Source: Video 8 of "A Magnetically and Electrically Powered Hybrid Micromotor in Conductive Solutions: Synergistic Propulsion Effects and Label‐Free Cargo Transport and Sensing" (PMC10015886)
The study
The authors build a micromotor, a Janus particle made of a green fluorescent polystyrene sphere with one hemisphere coated in chromium, nickel and gold. A rotating external magnet rolls and steers it, and an AC electric field between two ITO-coated glass slides exerts dielectrophoretic forces on nearby cargo. They test it in solutions of different conductivity.

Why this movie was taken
To test the system with live, intact human K562 leukaemia cells in 1x PBS (about 13 mS/cm), at 1 MHz and 75 V, a higher voltage than the usual 20 V. The view is from an inverted microscope. The large sphere is the Janus particle: its metal-coated side looks dark, its bare polystyrene (dielectric) side bright green. The smaller round objects are cells; any dye on them is not stated for this movie. At least two clips at different magnifications are joined, so the printed clock may restart. Frame interval is not given. Scale bars 30 µm; the two bars give different particle sizes, so the first may be unreliable. Printed captions give the authors' interpretation.

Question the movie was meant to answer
In 1x PBS at this voltage, how do cells near the particle behave relative to each of its two sides?

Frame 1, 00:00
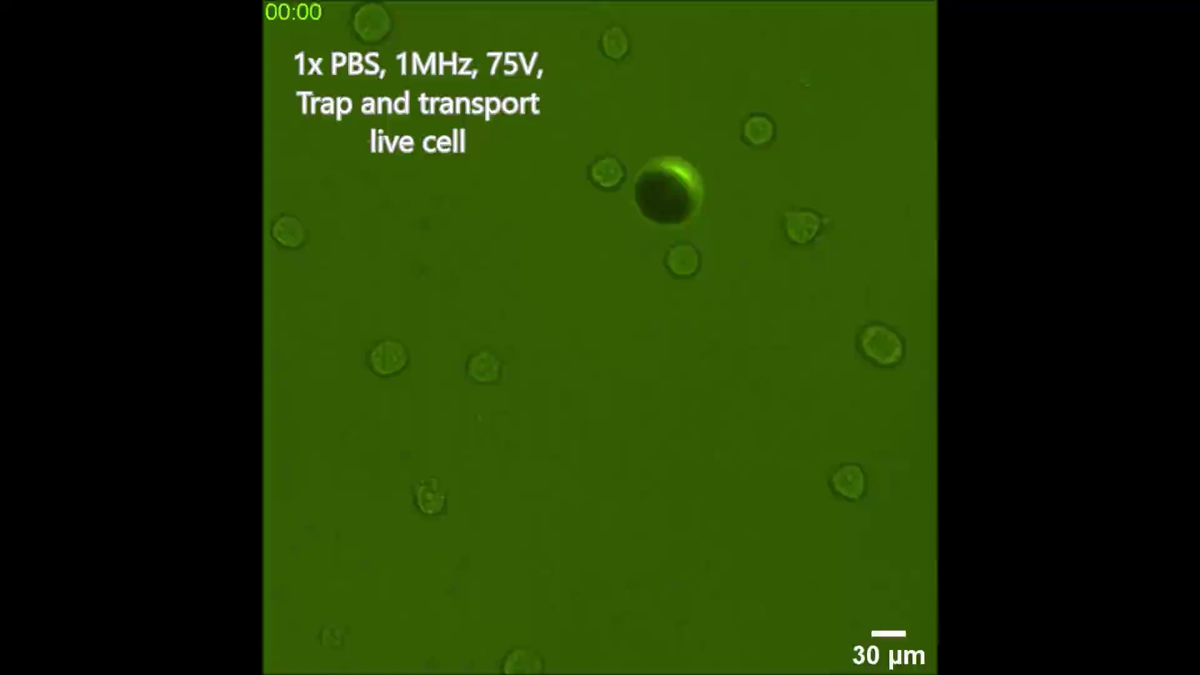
K562 cells are leukaemia cells that grow in suspension, so they stay round and largely unanchored, and a weak force can move them. An intact cell is a conductive cytoplasm inside a thin insulating plasma membrane. At 1 MHz, field partly couples through the membrane capacitance, but the cytoplasm is typically less conductive than 1x PBS. The cell should therefore polarise less than its surroundings and be pushed toward weaker field (negative dielectrophoresis).

The Janus particle supplies the field gradients. If the field runs between the slides, metal should concentrate it above and below the sphere and weaken it around the sides, while bare polystyrene should do roughly the opposite. Cells lying alongside would then probably be drawn to the metal side and repelled from the dielectric side, which is what the movie can test.

At the start, the cells are dispersed and none is clearly attached to the particle. The two nearest flank its dark metal hemisphere across small gaps, too little to show attraction yet. Most cells have smooth, round outlines consistent with intact membranes, but one is ragged and granular and another has a pointed protrusion, so condition varies. One frame cannot show whether the field is already acting.

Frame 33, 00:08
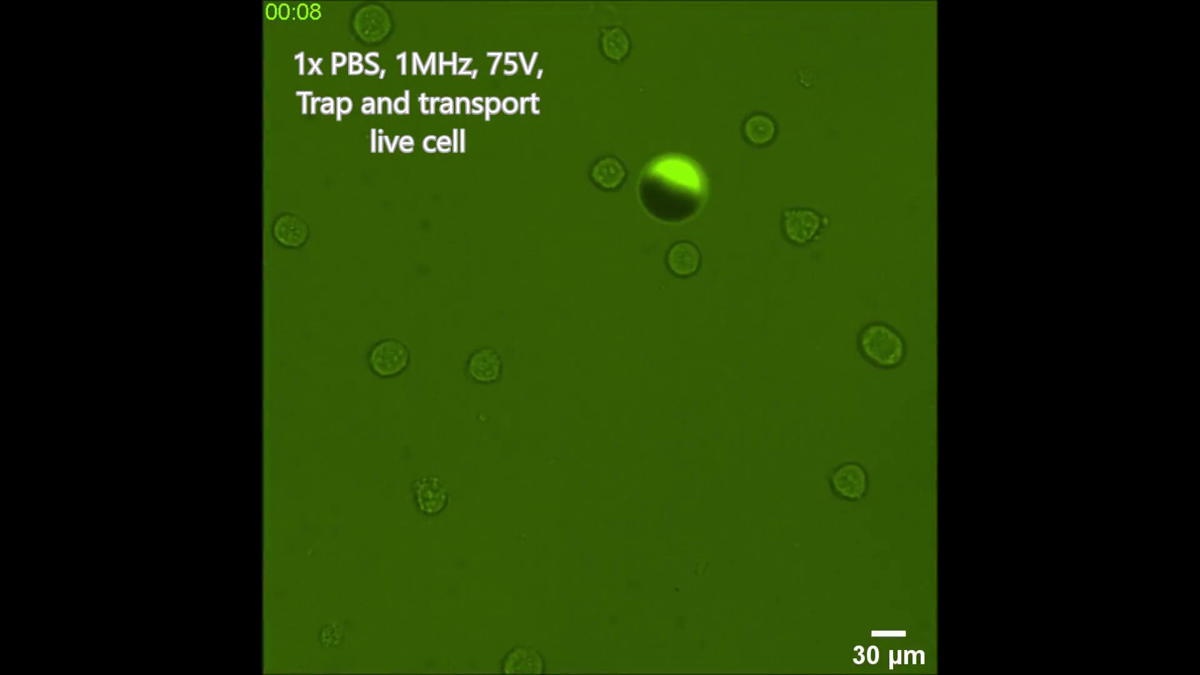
The K562 cells stay where they settled for about eight seconds, and even the two beside the metal hemisphere are not drawn in. Nothing visible is pulling on them, so the AC field was probably off or too weak to overcome drag and contact with the glass.

The Janus particle then turns abruptly between about 00:07 and 00:08, shifting slightly as it does so. Its metal cap had been tilted toward the viewer; now about half the bare polystyrene is exposed. In other work, a field across the chamber turns such particles until the metal–polystyrene boundary stands parallel to it, so this probably marks field switch-on, though the magnet could also have turned it.

The metal now faces one neighbouring cell squarely, while the other lies near the boundary. Neither has responded yet, and the cells show no swelling or new rupture. The pointed cell has small bodies at its edge, possibly blebs or debris, but they were there before the turn.

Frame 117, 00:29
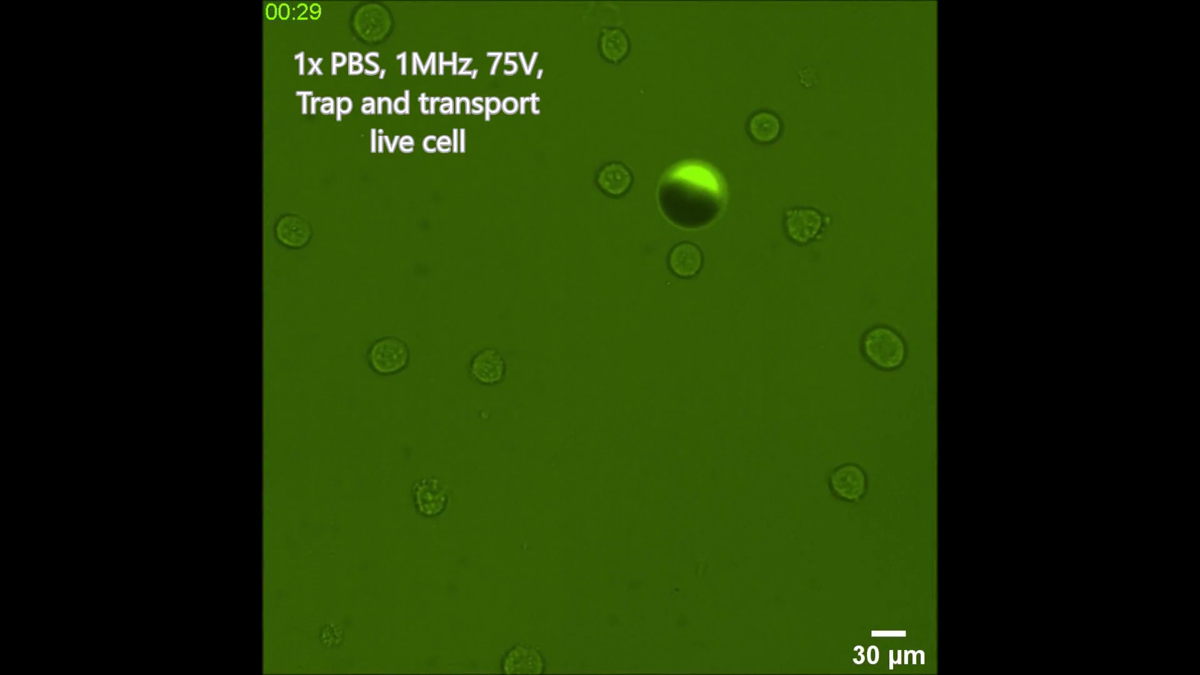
The K562 cells remain untrapped while the Janus particle is reoriented beside them, so this still looks like steering rather than capture. Between 00:08 and 00:22 the particle turns about a quarter turn in the plane of the slide, with its metal–polystyrene boundary still upright, swinging the metal away from the nearest cells and the bare polystyrene toward one neighbour. That cell is not clearly repelled; its slight creep is close to the drift of distant cells.

By 00:26 the metal cap faces the viewer, and by 00:29 the boundary is upright again with metal toward the other neighbour. The gap to that cell narrows slightly because the particle moved; the cell barely shifted. Since the view is from below, the heavy cap may have settled downward while the field was briefly off, but magnetic rolling could do the same. The field's state therefore remains uncertain. Outlines are unchanged, giving no visible sign of field damage.

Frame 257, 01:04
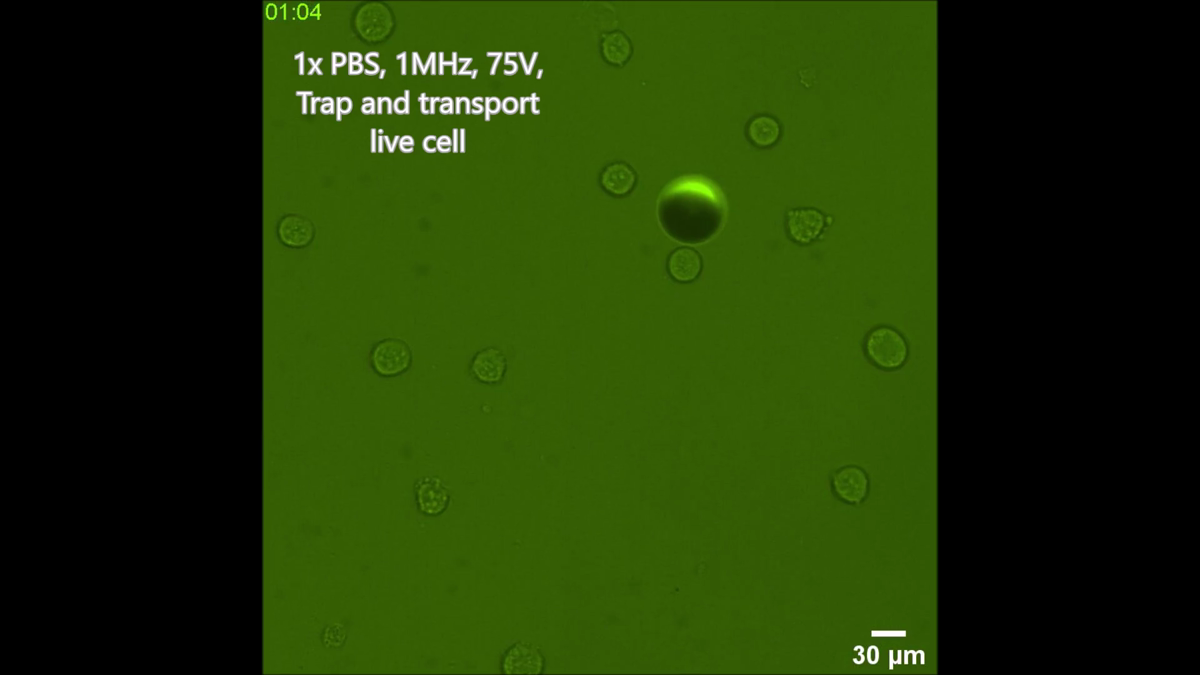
The K562 cells are still not visibly captured. The Janus particle is closing in on one of them, probably rolled by the rotating magnet. Around 00:35–00:46 the particle first swings its metal somewhat away from the cell it had been facing. By 00:52 it has turned the metal squarely back, and it advances slowly by about a fifth of its own diameter. The gap to that cell shrinks to a sliver, but the cell does not move in to meet it. It creeps slightly ahead of the particle, probably through drift and displaced fluid, so the particle accounts for the approach.

From 00:58 the polystyrene narrows to a crescent, so the metal–polystyrene boundary is no longer upright. This suggests that any electrical alignment is weak or absent and the magnet controls the pose. Neighbours beside the polystyrene are not repelled. The approached cell stays round, with no visible damage. With metal and membrane nearly touching, trapping can be tested by whether the cell follows when the particle moves away.

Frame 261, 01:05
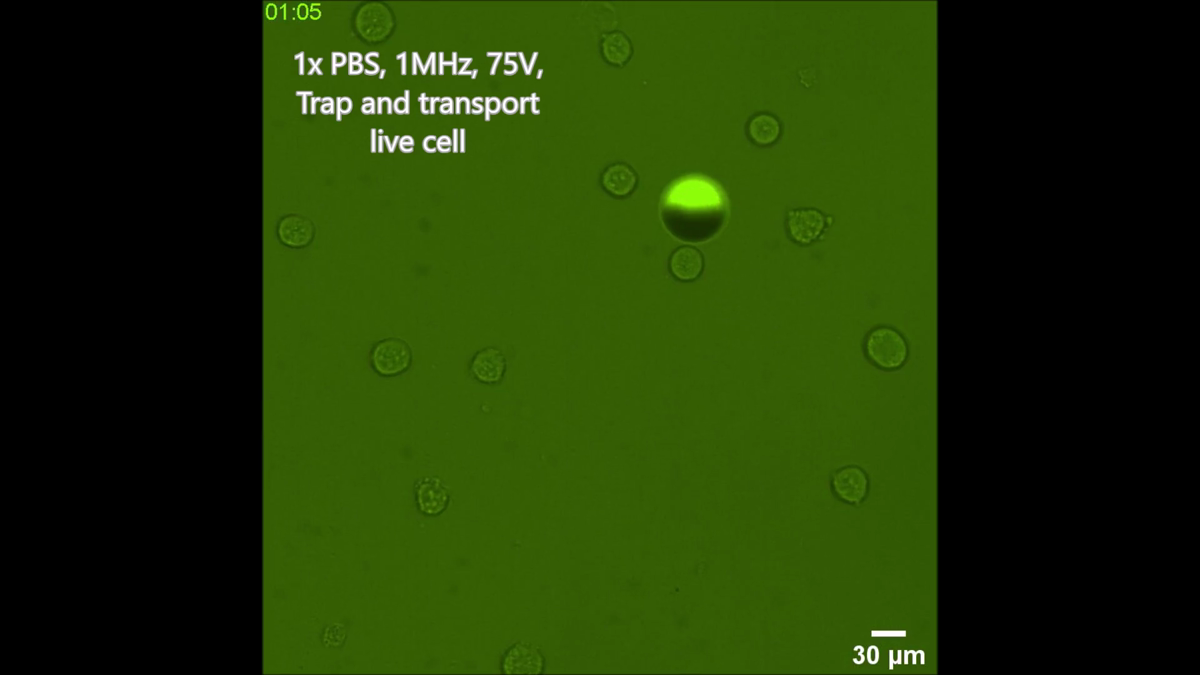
The Janus particle rights itself abruptly beside the K562 cell, probably because the AC field has come on or been raised. Within about a second, the bare polystyrene widens from a crescent to roughly half the sphere, so the metal–polystyrene boundary again stands upright, as at 00:08. A repeat of that quick turn strengthens the case for electrical alignment over magnetic rolling, although a magnet adjustment remains possible.

The turn leaves the metal equator facing the nearby cell, where the field between the slides should be weakest and a cell less polarisable than 1x PBS should be held. The cell makes a tiny move in the same general direction as the particle, and the gap stays a sliver. That hints at coupling, but the step is too small to separate trapping from displaced fluid. A neighbour on the polystyrene side shifts slightly outward, also too little to show repulsion. The cell remains round, with no visible swelling or rupture.

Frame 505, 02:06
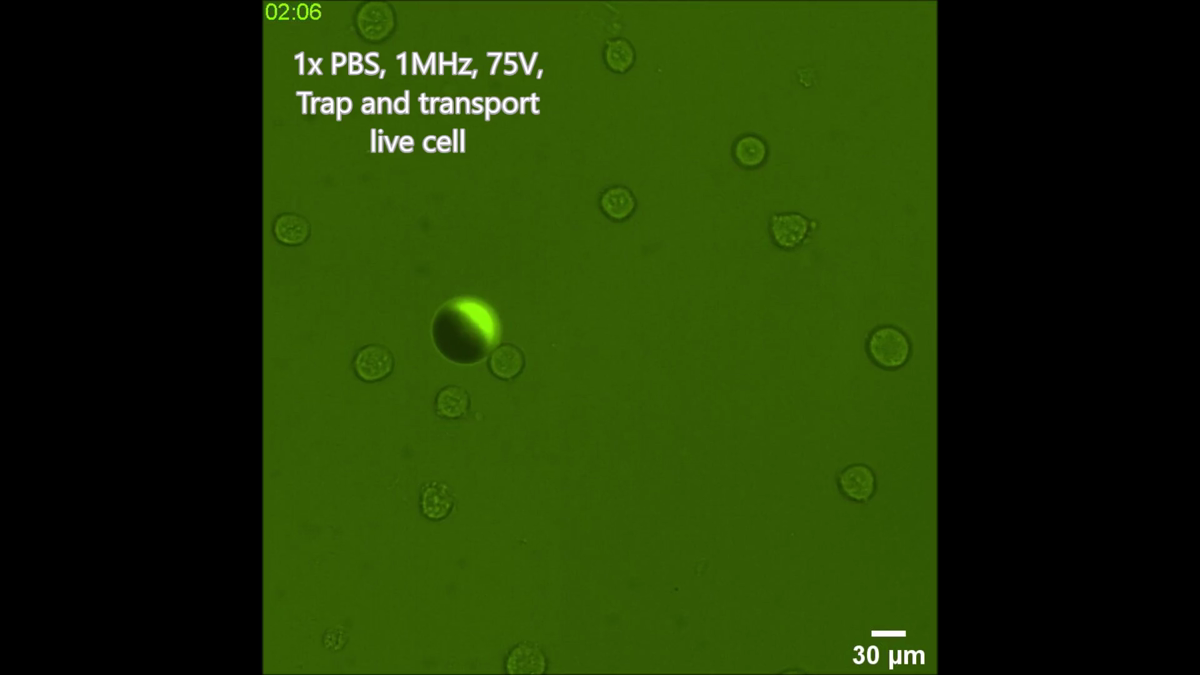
The Janus particle now carries the K562 cell with it, the clearest evidence so far of trapping. After small steering moves until about 01:25, it travels nearly four of its own diameters, mostly between 01:36 and 01:56. The cell slips around the metal from its first position to the trailing flank, yet keeps near-contact. A cell behind the particle cannot simply be pushed, and other cells move far less, so a holding force is likely. Negative dielectrophoresis into the weak-field zone beside the metal fits best, though adhesion could contribute.

On the polystyrene side, one cell shifts outward as the particle passes, then drifts back toward its wake. This could be weak repulsion, but displaced fluid could explain both moves. Another cell is displaced as the pair arrives.

By 02:06 transport has nearly stopped and the metal has swung away, leaving the carried cell near the metal–polystyrene boundary, not visibly released. It remains round, with no sign of rupture.

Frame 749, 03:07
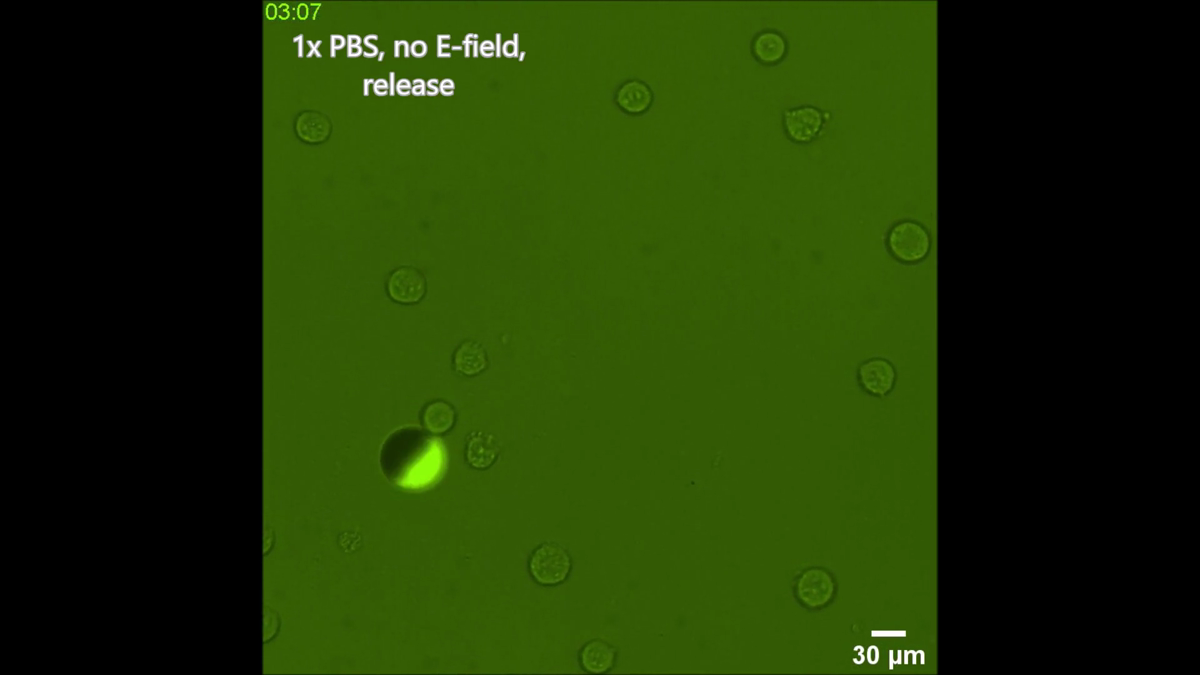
With the AC field off, according to the caption from 02:18, the K562 cell should no longer be held by dielectrophoresis, yet it does not separate. The field's absence fits the Janus particle's tumbling: its cap faces the viewer at 02:16, its polystyrene by 02:25, and the boundary is often not upright afterwards. The magnet probably rolls the particle about 3.5 diameters, mostly after 02:47, and the smooth carried cell shifts round to its rear.

The cell then circles the turning particle. Around 02:58 it passes from the trailing to the leading edge within about a second, although the particle barely advances. It looks defocused at both edges, as if lifted, so it was probably carried over the top. By 02:59 the particle lurches forward over half a diameter and blurs, as if climbing over the cell, which shows beneath its polystyrene edge and is again trailing, in near-contact, at 03:07.

A cell simply pushed or drawn along would not circle the particle, so membrane adhesion, helped by swirling flow, probably couples them; residual field is less likely. The granular neighbour touched in passing is left behind. This weakens the earlier transport as proof of dielectrophoretic trapping, because the same cell is involved. The carried cell remains round, without visible rupture.

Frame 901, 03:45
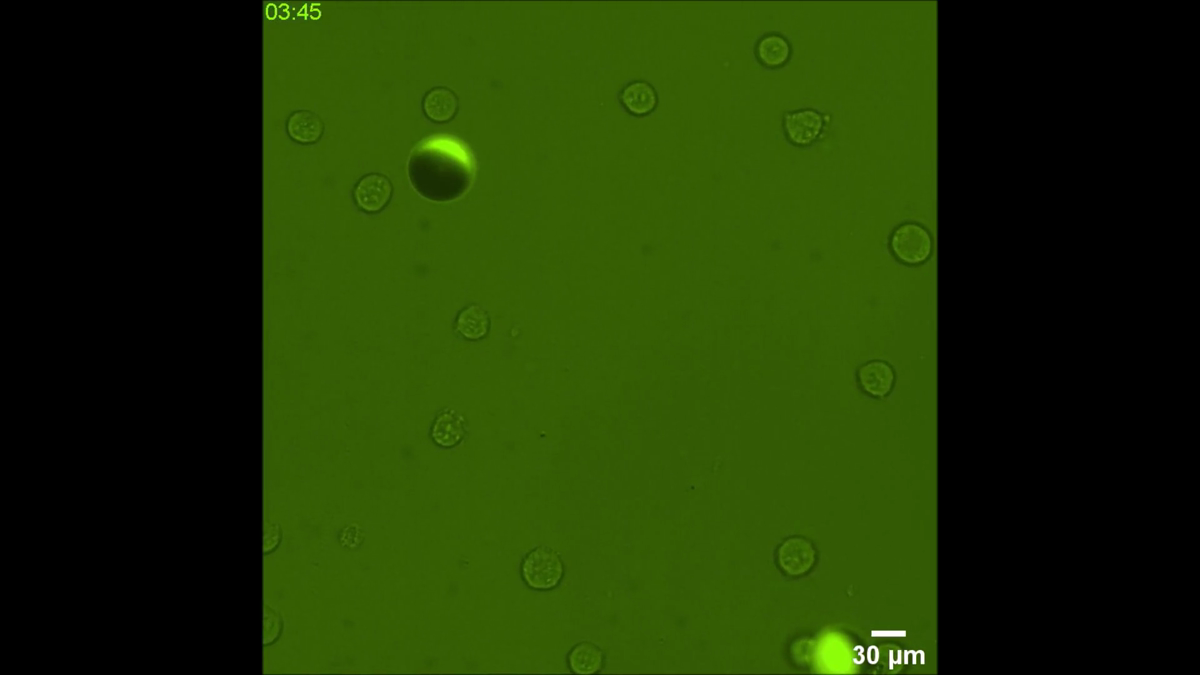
The smooth K562 cell finally comes free after riding over the rolling Janus particle, probably because any adhesion was weak and the turning surface sheared it off. As the particle rolls about four diameters, the cell shifts to its polystyrene side by 03:13 and to its rear by 03:20, following there until 03:26. It tucks in at the rear at 03:27, disappears by 03:28, and emerges ahead by 03:30, defocused again as if lifted. Metal and polystyrene alternate toward the viewer over these seconds, so the particle is tumbling, and a cell hidden from an objective below was probably carried over the top. Rotational flow could contribute.

A gap opens around 03:33 and is clear by 03:35. The freed cell still travels most of a particle diameter ahead across that gap, probably driven by displaced fluid, and shows no obvious damage by 03:45.

A different granular cell ahead is pushed forward and aside without being held, though metal faces it at first. Another cell shifts before a second particle, entering with a cell beside it, visibly reaches it, again suggesting displaced fluid moves cells. The tumbling fits an absent field, so release need not coincide with switch-off.

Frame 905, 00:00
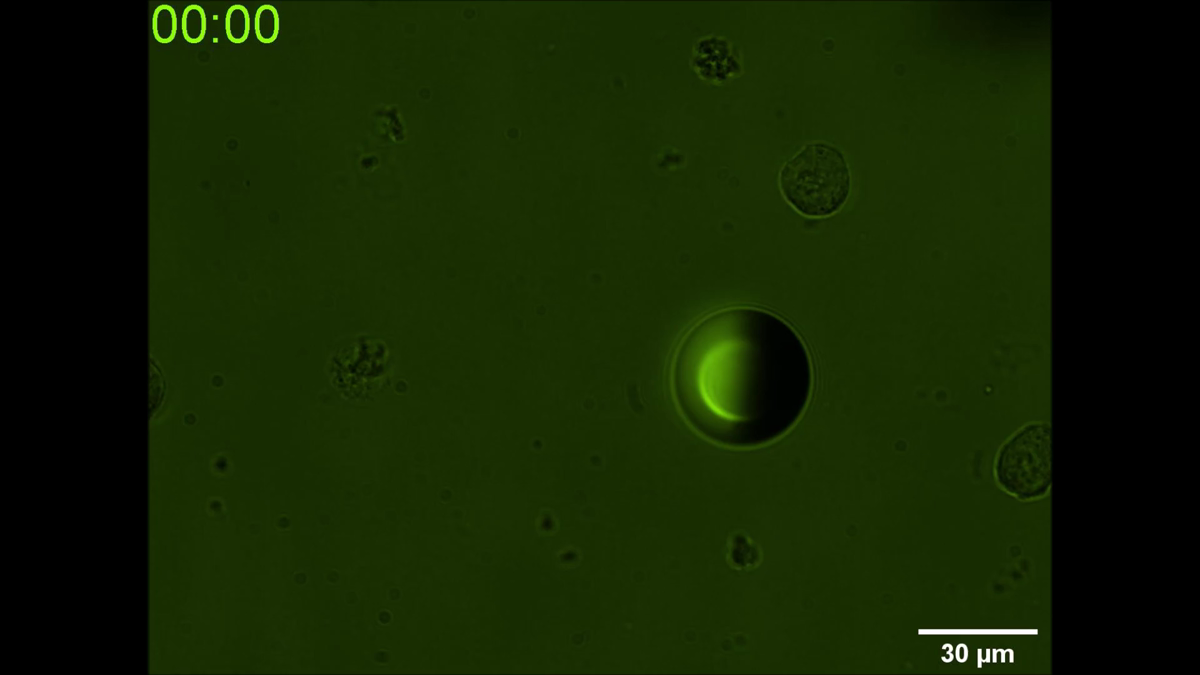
A new clip at higher magnification starts here, so these are different K562 cells and nothing in this frame continues the release at 03:45. Two cells on the metal side of the Janus particle have continuous, rounded outlines consistent with intact plasma membranes. By this scale bar the whole cell is roughly 18 µm across, plausible for K562, whereas the first clip's bar made its cells nearly twice that, so this bar is probably the better one.

Several ragged, granular bodies without a smooth rim are probably dead cells or their fragments. If their membranes leak, PBS ions would equilibrate with their interiors and they could polarise differently, making them a poor guide to how intact cells respond.

The particle's metal–polystyrene boundary is upright, which fits electrical alignment but cannot prove that the field is on. The nearest intact cell lies about three-quarters of a particle diameter away, near the boundary, so neither trapping nor repulsion is visible yet.

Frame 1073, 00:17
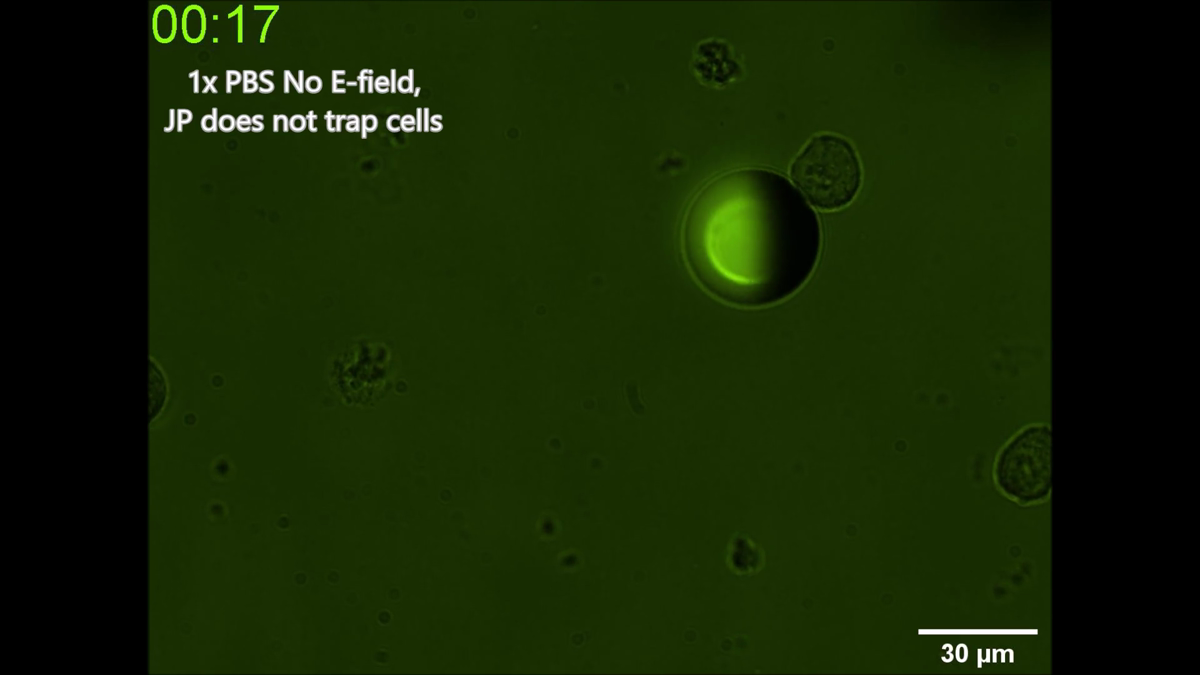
With the AC field off, according to the caption, the K562 cell is not drawn to the metal; the Janus particle comes to it. The particle first backs away by 00:05, leaving the cell in place, then reverses and reaches it by about 00:14. Between 00:05 and 00:08 the cell shifts a few micrometres ahead of the approaching particle while still separated from it, most simply because displaced fluid pushed it. The ragged bodies farther off barely move.

At 00:17 the particle has edged sideways and the cell moves slightly back toward it, staying against the metal flank. Fluid flow or weak membrane adhesion could do this, and contact alone is not trapping. The cell remains round, with no visible damage.

The metal–polystyrene boundary stays nearly upright without a field, so my earlier use of this pose as evidence of electrical alignment was too strong. Magnetic rolling about the axis joining the two faces would keep it upright while moving the particle along the boundary.

